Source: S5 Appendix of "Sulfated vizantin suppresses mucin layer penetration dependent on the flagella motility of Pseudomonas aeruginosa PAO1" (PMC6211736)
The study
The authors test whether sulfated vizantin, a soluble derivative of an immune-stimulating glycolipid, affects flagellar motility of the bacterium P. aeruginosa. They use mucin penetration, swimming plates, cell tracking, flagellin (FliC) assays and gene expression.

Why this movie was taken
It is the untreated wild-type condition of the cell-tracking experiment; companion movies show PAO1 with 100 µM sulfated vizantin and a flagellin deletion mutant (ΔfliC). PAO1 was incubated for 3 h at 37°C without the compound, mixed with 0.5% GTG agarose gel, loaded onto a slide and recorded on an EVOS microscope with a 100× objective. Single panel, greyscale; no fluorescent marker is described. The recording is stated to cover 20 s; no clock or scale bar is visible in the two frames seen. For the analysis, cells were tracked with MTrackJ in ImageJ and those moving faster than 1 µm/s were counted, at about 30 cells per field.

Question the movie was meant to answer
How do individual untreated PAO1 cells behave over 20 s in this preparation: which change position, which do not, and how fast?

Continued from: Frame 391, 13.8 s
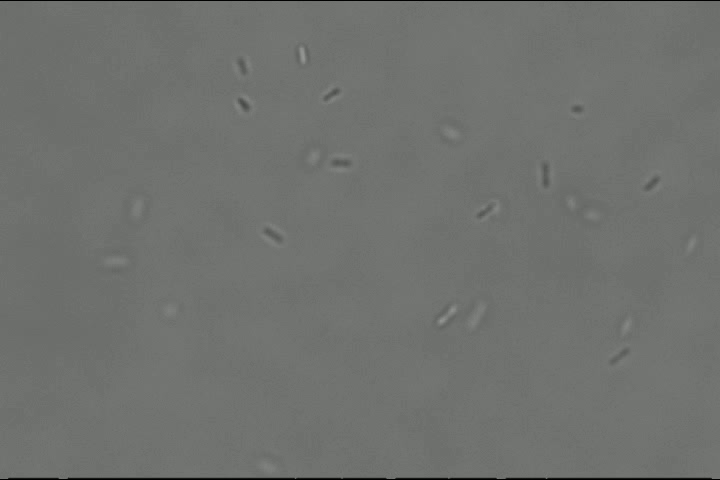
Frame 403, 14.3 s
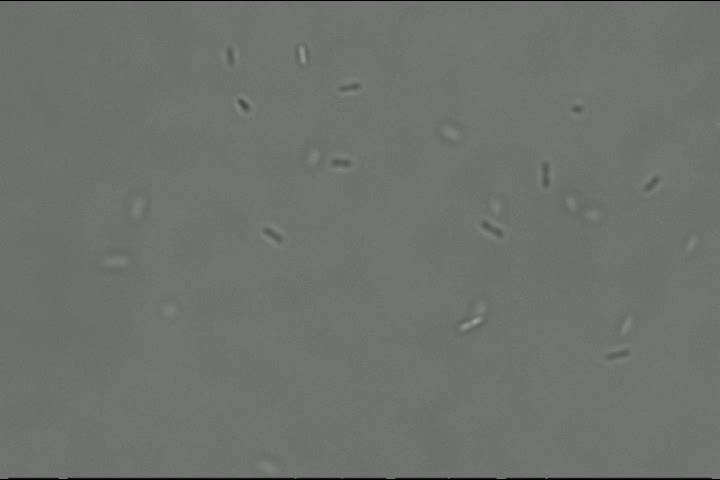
The active cells mostly turn and shuffle in this half second, and none of them makes a long run. Untreated cells can therefore be live yet cover little ground for a moment, as if their motors were switching often or their flagella were snagging.

The rod that tipped flat beside a still, blurred cell swings by about 100° and slides under one body length clear of it, so it was not stuck there. Near the top left, another rod turns roughly 60° within about 0.1 s, partly swings back, and shifts over half a length, too abruptly for Brownian rotation to be likely.

A sharp rod nearby, the one that had jumped at 5.8 s and stayed put since, holds position until about 14.2 s. It then hops most of a length between two camera images and turns about 25°, probably above 10 µm/s for a 2 µm rod, so eight seconds of stillness was not permanent arrest. The bright rod in the lower middle rocks its way about one body length to overlap its blurred neighbour, at only about 4-5 µm/s; contact is unproven.

The lower-right rod swings back and forth by up to 50° in place. Most others remain fixed.

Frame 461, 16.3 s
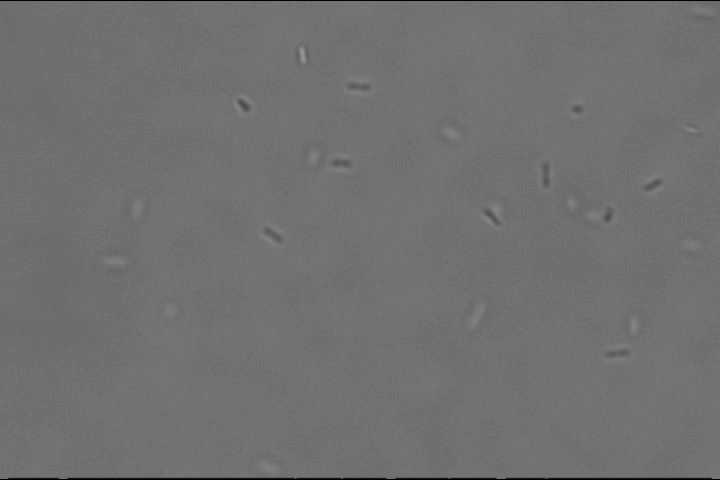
Swimmers are leaving neighbours, running and stopping again. The bright lower-middle rod pulls clear of its blurred neighbour, so their overlap was not lasting adhesion. It aligns with that cell, speeds up to about four body lengths between 14.9 and 15.3 s, probably near 20 µm/s for a 2 µm rod, then brakes beside two still, blurred cells. The same rod stands end-on at 16.0 s and tips over by 16.3 s, as if its motor paused or its flagellum snagged.

The sharp rod that had slid clear of a blurred cell goes out about three body lengths by 15.6 s, turning as it goes, then comes back almost to its start, mostly after 16.0 s. Motor reversal fits; elastic recoil is less likely over that path.

An upper-right swimmer runs at least five body lengths in half a second, reaching about 30 µm/s, then stops by 15.8 s. The swimmer at the top left leaves across the top edge by 14.6 s.

Two turning cells show that stillness can begin and end. The lower-right rod stops rocking after 14.6 s and then keeps its angle within a few degrees, so it is probably pinned. The right-edge cell, locked since about 13 s, starts turning again after 16.0 s. Most other sharp rods remain fixed.

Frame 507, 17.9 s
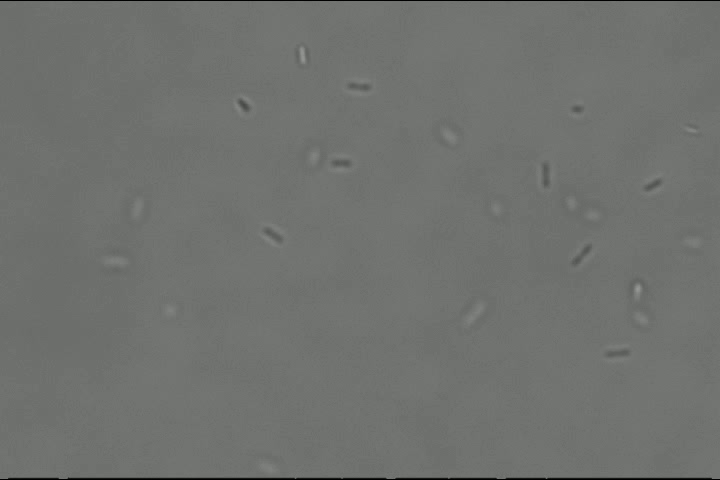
One swimmer keeps running with sharp course changes while another parks. The rod that had gone out and back leaves its blurred neighbour. It covers about three body lengths by 16.6 s, near 20 µm/s for a 2 µm rod, and slows by 16.8 s. It then turns sharply and crosses over the newly parked rod by 17.2 s. Nearly stationary from 17.4 s, it flips by about 60° from one camera image to the next until 17.8 s, then moves off again. Motor switching or pausing fits these turns, though gel obstacles could contribute. The rod beneath is not displaced, so they probably lie at different depths.

That rod, the former end-on cell, flattens, travels about two body lengths by 16.7 s, turns roughly 30°, then holds position and angle for about a second. This strengthens the idea that some fixed sharp rods are arrested swimmers, perhaps held at the glass or in gel.

A small blurred cell above the lower-right rod, fixed in place and angle since the start, turns and drifts about one body length, as if something that held it had given way. The right-edge cell turns and returns without travelling, and the blurred rod below the middle rotates only slowly, within Brownian range. Most other sharp rods remain fixed.

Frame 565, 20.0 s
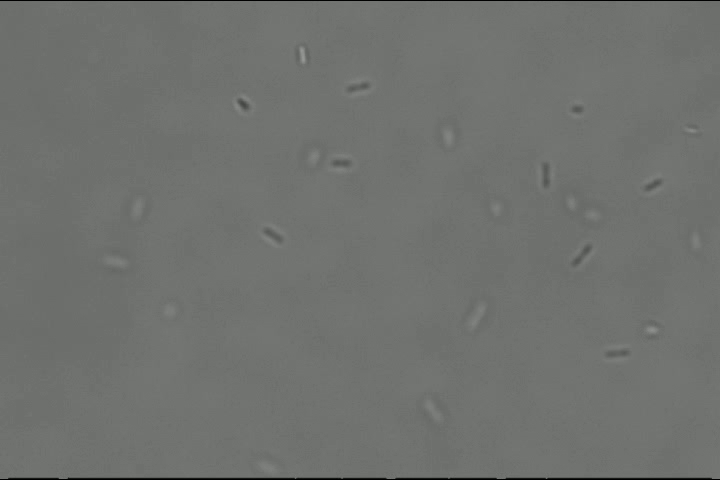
One swimmer dominates these last two seconds and again combines running with a sharp turn. In the lower right, two cells lie close together or overlap at 18.3 s. One leaves, probably the tilted bright cell, covering about nine body lengths by 19.3 s and peaking above 20 µm/s for a 2 µm rod. It then slows, swings its axis through more than 60° and by 20.0 s has come back upward about one length along the new axis. A motor pause followed by reversal would fit, as would a gel obstacle. Its partner only turns and drifts slightly, so the encounter did not bind them.

The right-edge cell holds, then flips by nearly 90° after 19.6 s without travelling. The upper-middle and a few other rods rotate about fixed centres, mostly within Brownian range.

At the end, most of the roughly 24 visible cells remain in place. The untreated baseline is therefore a minority swimming fast but intermittently among many fixed cells. Because halted swimmers restarted earlier, any single moment probably undercounts the cells with working flagella.

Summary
*P. aeruginosa* normally swims with one polar flagellum, whose rotary motor can push, pull or pause. Too fast for pili or diffusion, the runs here fit flagellar swimming, although no filament is visible. Swimming is evident by 0.4 s, when one cell crosses about three body lengths in under 0.2 s. Swimmers then mix runs, stops and turns. Two can be followed almost throughout. The sharp rod at the far left runs to mid-field, goes out and returns by 5.0 s, turns on the spot near the top until 11.7 s, runs again, and probably makes the nine-length run ending at 19.3 s. The bright, nearly end-on rod sets off at 4.9 s, turns sharply near 6.5 s, halts and restarts repeatedly, and parks from about 16.7 s. Others restart after stops (8.7-9.0 and 10.3-10.5 s). Motor switching or pausing would fit, but gel snags and elastic recoil remain possible. Encounters leave swimmers free, while most cells keep their places. The right-edge cell that flips in place from 3 s on is not the one that swam in from the right edge at 0.7 s.

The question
The movie answers partly. Of roughly 25 starting cells, about 18 stay within about half a body length for 20 s, two of them turning on the spot; about seven move a body length or more or leave, and others enter. Swimmers run at roughly 10-30 µm/s if a rod is 2 µm long, with pauses and slower creeping. The best evidence is at 0.4, 2.3, 5.0-5.3, 8.7-9.0 and 18.3-20.0 s. Only about eight to nine distinct images per second were recorded, there is no scale, and focus changes hide movement in depth. In the ΔfliC companion no cell changes place, and in the sulfated vizantin companion one clearly does; this agrees with flagellar swimming, but each is a single field. This movie alone cannot show an effect of sulfated vizantin or prove dependence on FliC.

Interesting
1. Many stationary rods keep their angle within a few degrees for 20 s, as ΔfliC cells do. A free 2 µm rod should rotate visibly, so they are probably pinned by gel or glass rather than merely lacking thrust. Pinning can start and end: the lower-right rod locks after 14.6 s, the right-edge cell locks from 13 to 16 s, and a cell fixed for 16 s then drifts off. Confidence is fairly high. Varying agarose concentration with depth imaging would test this.

2. Some cells turn repeatedly, then run. In soft agar and agarose, confined *P. aeruginosa* does this while its flagellum probes neighbouring pores (PMC13188907), so short speed counts may underestimate motile cells. Confidence is moderate. Labelled flagella, in gel and in liquid, would test this here.

3. The swimmer that parks near 16.7 s looked two-lobed at 8.5 and 11.9 s. In sharp focus at the end it is longer, and more deeply notched at its middle, than the sharp rods measured beside it. It may be swimming while preparing to divide. Confidence is low to moderate. Membrane and FtsZ labels with longer tracking would test this.

